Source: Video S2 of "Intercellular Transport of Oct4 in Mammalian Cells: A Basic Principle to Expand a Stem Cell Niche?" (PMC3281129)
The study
The authors culture STRO-1+ mesenchymal stem cells from regenerating deer antlers (fallow deer pedicle periosteum or red deer antler growth zone; which one is filmed here is not stated). They examine the long, thin connections between the cells and ask whether these could serve as a route of communication, including for the transcription factor Oct4.

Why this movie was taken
It is part of the live description of these connections. It is the pseudo-coloured version of Video S1, a close-up of one membranous connection between STRO-1+ cells, apparently from a phase-contrast recording. No fluorescent marker is described for this recording; the colours are artificial, seem to recode image brightness, and do not identify any molecule. The colour scale is not given. Single panel; the printed scale bar is 50 µm and 'UMG' is a logo. The Video S1 caption gives one picture every 10 s over 360 s; the methods mention 30 s intervals for speed measurements, so the exact frame spacing is unsure. Some file frames are duplicates.

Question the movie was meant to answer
Does anything inside the connection change position over time, and if so, where and how?

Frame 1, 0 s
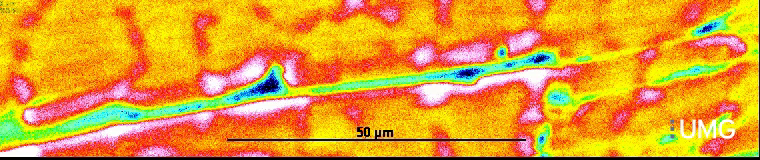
Antler stem cells, mesenchymal progenitors that help rebuild the antler each year, stay joined here by a long, thin extension of the cell surface. It runs at least 90 µm through the field, and both cell bodies lie outside it. Such a process is a membrane sleeve around cytoplasm. In other cells, slender connections contain actin, and thicker ones often contain microtubules too, along which motors can carry vesicles and mitochondria. At roughly 2 µm across, this one is thicker than a classic tunnelling nanotube, so it probably has room for organelles. Whether its cytoplasm is continuous with the neighbour's cannot be judged from this image.

The process is taut and nearly straight, suggesting tension between its attachments, but it is not uniform. A large wedge-shaped swelling bulges to one side, and two smaller ones lie about 33 and 45 µm farther along, before the process narrows toward finer strands. Their strong contrast, with a bright phase halo alongside, fits locally thicker or denser cytoplasm, perhaps packed cargo; a membrane ruffle or branch point could look similar. No molecule, including Oct4, is labelled. The test is whether these swellings travel, and in which direction, or stay anchored while changing shape.

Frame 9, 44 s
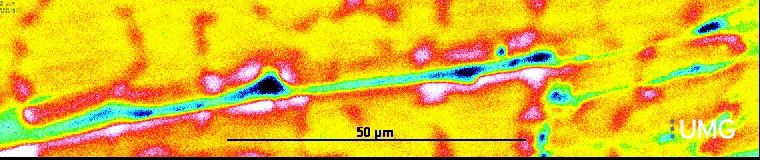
The process is reshaping its largest swelling while its overall course stays put. The sharp peak of the wedge sinks by roughly 1 to 1.5 µm and blunts, in steady steps, and its base broadens into a more symmetrical mound. The membrane is probably relaxing back along the taut process as the actin holding up the peak turns over, with cytoplasm or cargo settling into the base; a turn of the swelling out of the plane could look similar. The core also looks denser, but the whole field darkened, so this does not show that material was added.

A small density on the thicker side creeps about 1.5 to 2 µm toward the wedge, which may be cargo moving inside the process or a slight surface ripple. If the labelled times hold, that is about 0.04 µm/s, well below typical fast motor transport. The two swellings farther along keep their places, so there is no shared drift of contents along the process.

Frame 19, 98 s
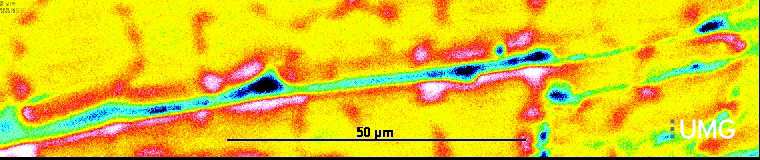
The process now shifts its contents in opposite directions along the same stretch, while the membrane sleeve keeps its course. The small density on the thicker side continues toward the wedge, covering another 2.5 to 3 µm at about 0.05 µm/s and stretching out as it goes. Having kept one direction since the start, it looks less like a random ripple and more like cargo, perhaps a mitochondrion or vesicle cluster that is slowly or intermittently pulled along microtubules; a travelling membrane bulge remains possible.

The wedge's dense core, by contrast, slides back by somewhat under 1 µm toward that density, flattening and trailing a tail along the process. Its peak stays in place but narrows to a fine tip, so the symmetrical mound was only transient. Probably the membrane is held at the tip, perhaps by actin or an attachment, while cytoplasm redistributes beneath it. The two swellings farther along stay put, which argues against bulk flow or stage drift.

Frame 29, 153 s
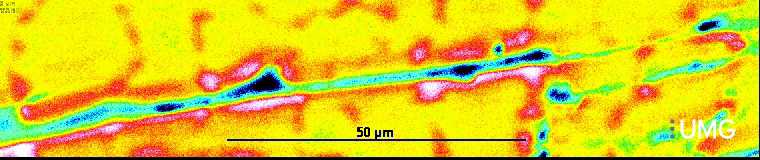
The process now briefly probes outward from its largest swelling and then draws the probe back in. A fine projection, about 2 µm long, becomes distinct at the wedge's tip within about 11 s and points toward the farther swellings. It then shortens and thickens over some 40 s, merging into a blunter, broader peak. This is probably a filopodium-like spike, pushed out by actin polymerisation and reabsorbed; a membrane fold swinging into focus could look similar. The dense core stops sliding back and regains a compact triangle slightly closer to the peak. Its backward shift therefore looks like local remodelling rather than sustained transport.

The small density on the thicker side hardly advances at first, then gathers into a shorter, denser body about 1 to 1.5 µm nearer the wedge. Its uneven progress, averaging about 0.02 µm/s, fits cargo that pauses and restarts, though a membrane bulge remains possible. The two farther swellings remain anchored.

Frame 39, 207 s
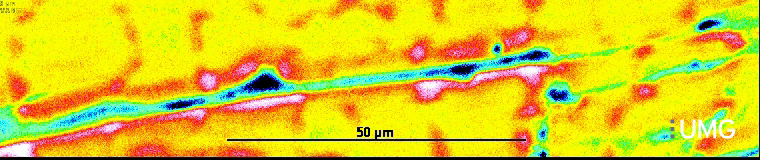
The process now carries cargo-like material along its thicker side while a small body begins to emerge from the far edge of its largest swelling. The density on the thicker side advances at nearly every step, covering about 2 µm toward the wedge at roughly 0.04 µm/s. After its earlier slowing, this renewed run in the same direction strengthens the case for slow or intermittent motor-driven transport, perhaps of a mitochondrion or vesicle cluster. A travelling membrane bulge is not excluded. A fainter speck ahead drifts slightly back, so the density closes on it until the two nearly join; whether they fuse cannot be seen.

The wedge's peak slides back by about 0.5 µm and rounds into a more symmetrical mound, while its dense core ends where it began, so this is mainly a change of shape, probably cortical actin relaxing. A small density separates from its trailing side and drifts about 1.5 µm toward the thicker side, against the main traffic. From 191 s a faint density also protrudes from the wedge's edge facing the farther swellings, perhaps the first part of some cargo leaving. The farther swellings stay almost in place, so the movements remain local.

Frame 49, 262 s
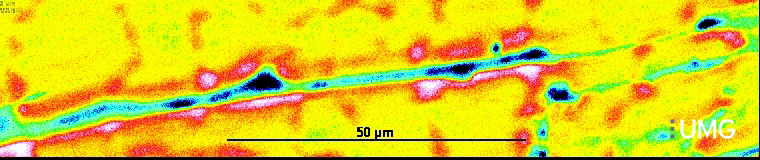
The process pauses its slow cargo while a small, dense body moves out of the far side of its largest swelling. This body can be followed from the wedge's edge at 207 s: it creeps outward at each step, then at 262 s lies roughly 9 µm past the wedge's centre as a compact, slightly elongated density. It covers about 5 µm toward the farther swellings, at around 0.09 µm/s by the labelled times and faster toward the end. The continuous path makes transport more likely than local gathering of cytoplasm or cargo rising into focus. It is probably a vesicle or small mitochondrion, perhaps moved by microtubule motors; where it was before it left the wedge cannot be seen.

The density on the thicker side shifts by less than about 0.5 µm, supporting stop-and-go movement rather than steady flow. The faint speck ahead of it instead moves on by about 2 µm and meets the small density trailing the wedge, so the two form one elongated body while a clear gap opens behind them. The wedge keeps its place as its peak narrows again, probably through renewed actin support at the tip. The farther swellings stay almost in place.

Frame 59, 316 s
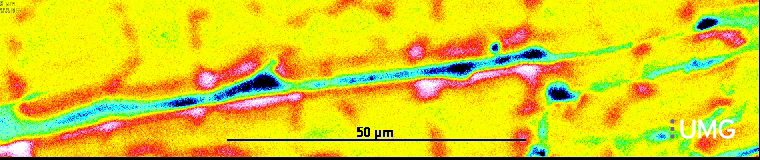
The process now carries small, dense bodies outward from its largest swelling. The elongated density seen beyond the wedge at 262 s resolves into two bodies, and both advance toward the farther swellings. The leading one covers about 8 µm, averaging 0.15 µm/s by the labelled times, and reaches about 18 µm past the wedge's centre; the second follows 2 to 4 µm behind, covering about 6 µm. Their repeated advance in one direction favours transport, probably of vesicles or small mitochondria by microtubule motors. Because they move between pictures by almost as much as they are apart, each body's identity is not certain.

On the thicker side, the slower density gains under 0.5 µm in this same direction, toward the wedge, so it is nearly halted while the smaller bodies travel. The wedge's core meanwhile draws out a tail that joins the small elongated body just behind it, suggesting local merging or crowding of cytoplasm; the slower density stays separate. By the last step a fine, hooked spike extends about 1 to 1.5 µm from the wedge's tip, a second probable actin-driven probe. The farther swellings hold their places to within about 0.3 µm, and no body has yet reached them.

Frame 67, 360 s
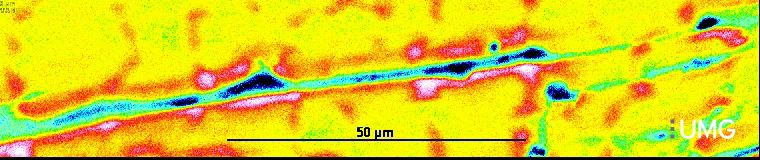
The process replaces one probe with another at its largest swelling, while the small bodies beyond it pause. The hooked spike shrinks back into the wedge over about 28 s, then a new one, about 1.5 µm long, appears within 11 s, roughly 2 µm nearer the thicker side and tilted that way. This quick turnover fits repeated actin assembly and retraction in a searching filopodium-like tip, though a flickering membrane fold is possible. The small body behind the wedge advances a further 1.5 to 2 µm and merges with the wedge's tail, widening the gap from the slower density. This is probably cargo being taken up into the swelling, though the tail itself may simply be drawing in.

The slower density creeps less than 0.5 µm. The two bodies beyond the wedge linger about 16 and 19 µm out with little further advance, a pause that stop-and-go motor transport would allow. The farther swellings remain almost in place. Material therefore changes position inside or along this connection, mostly toward the farther swellings, with only small shifts the other way. No body is seen to reach another cell, and nothing here identifies Oct4.

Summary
Antler mesenchymal progenitors keep a long, taut membrane process between them, at least 90 µm of it in view. Elsewhere, thin connections hold actin and thicker ones also microtubules (PMC11035862); neither filament is labelled here. The course of the process persists while its contents and surface remodel. On the thicker side, a small density creeps about 9 µm toward the largest swelling, slowing near 110 to 125 s and almost stopping from about 218 s. This is probably stop-and-go cargo, though a membrane bulge is possible. The largest swelling alternates between peaked and rounded (rounded at 44 and 207 s), shifts its core back and forth by up to about 1 µm, and puts out brief spikes at about 109, 316 and 355 s, probably actin-driven. From about 191 s, small material emerges at its far edge; by 262 s it has moved clear, resolves into two bodies, and spreads outward to about 16 and 19 µm. A faint speck on the thicker side also moves forward from about 207 s and merges with the swelling's tail by 344 s. The three swellings never travel like cargo, but all creep back by 1 to 1.5 µm, so "anchored" holds only approximately.

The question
Partly answered: something does change position in or along the connection. The 98, 207 and 262 s frames show the slower density nearing the largest swelling and then pausing; it averages about 0.025 µm/s, with runs of 0.04 to 0.05 µm/s. The 207, 262 and 316 s frames show smaller bodies leaving the swelling, at about 0.09 µm/s at first and then 0.11 to 0.15 µm/s, before they pause by 360 s. These movements all head toward the farther swellings, which fits the companion video's caption of unidirectional transport; backward movement is limited to the swelling's core and peak and to one small body that slips back 1.5 to 2 µm. The file holds only 27 distinct pictures, matching the first 27 of Video S1. If these are 10 s apart as captioned there, it spans 260 s and all speeds are about 1.4 times higher. Whether bodies lie inside the membrane, or pass from cell to cell, cannot be seen, and Oct4 is not addressed.

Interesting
1. Bodies leave the largest swelling on one side, and a body later merges with its tail on the other. The swelling might be a depot where cargo collects and is released; the unlabelled Video S1, which runs on longer, shows a second density travelling out from it. Low to moderate confidence, because no body is seen crossing it, and the one that merges does so after others have left. Label mitochondria and vesicles, image faster, and depolymerise microtubules.

2. Spikes repeatedly form and retract at the swelling's tip within tens of seconds. It could be a site for sensing or for starting a side branch. Moderate confidence in the turnover, low in its purpose. Image LifeAct and a membrane marker, then inhibit Arp2/3 or formins.

3. The swellings creep back together by nearly equal amounts, while a separate body beside the process keeps its place along that direction. Equal shifts suggest the process is pulled as a whole by a cell outside the field, rather than shortening between the swellings. Low to moderate confidence, since the shift is small and drift is incompletely excluded. Track substrate beads, cut the process by laser to measure recoil, and inhibit myosin II.

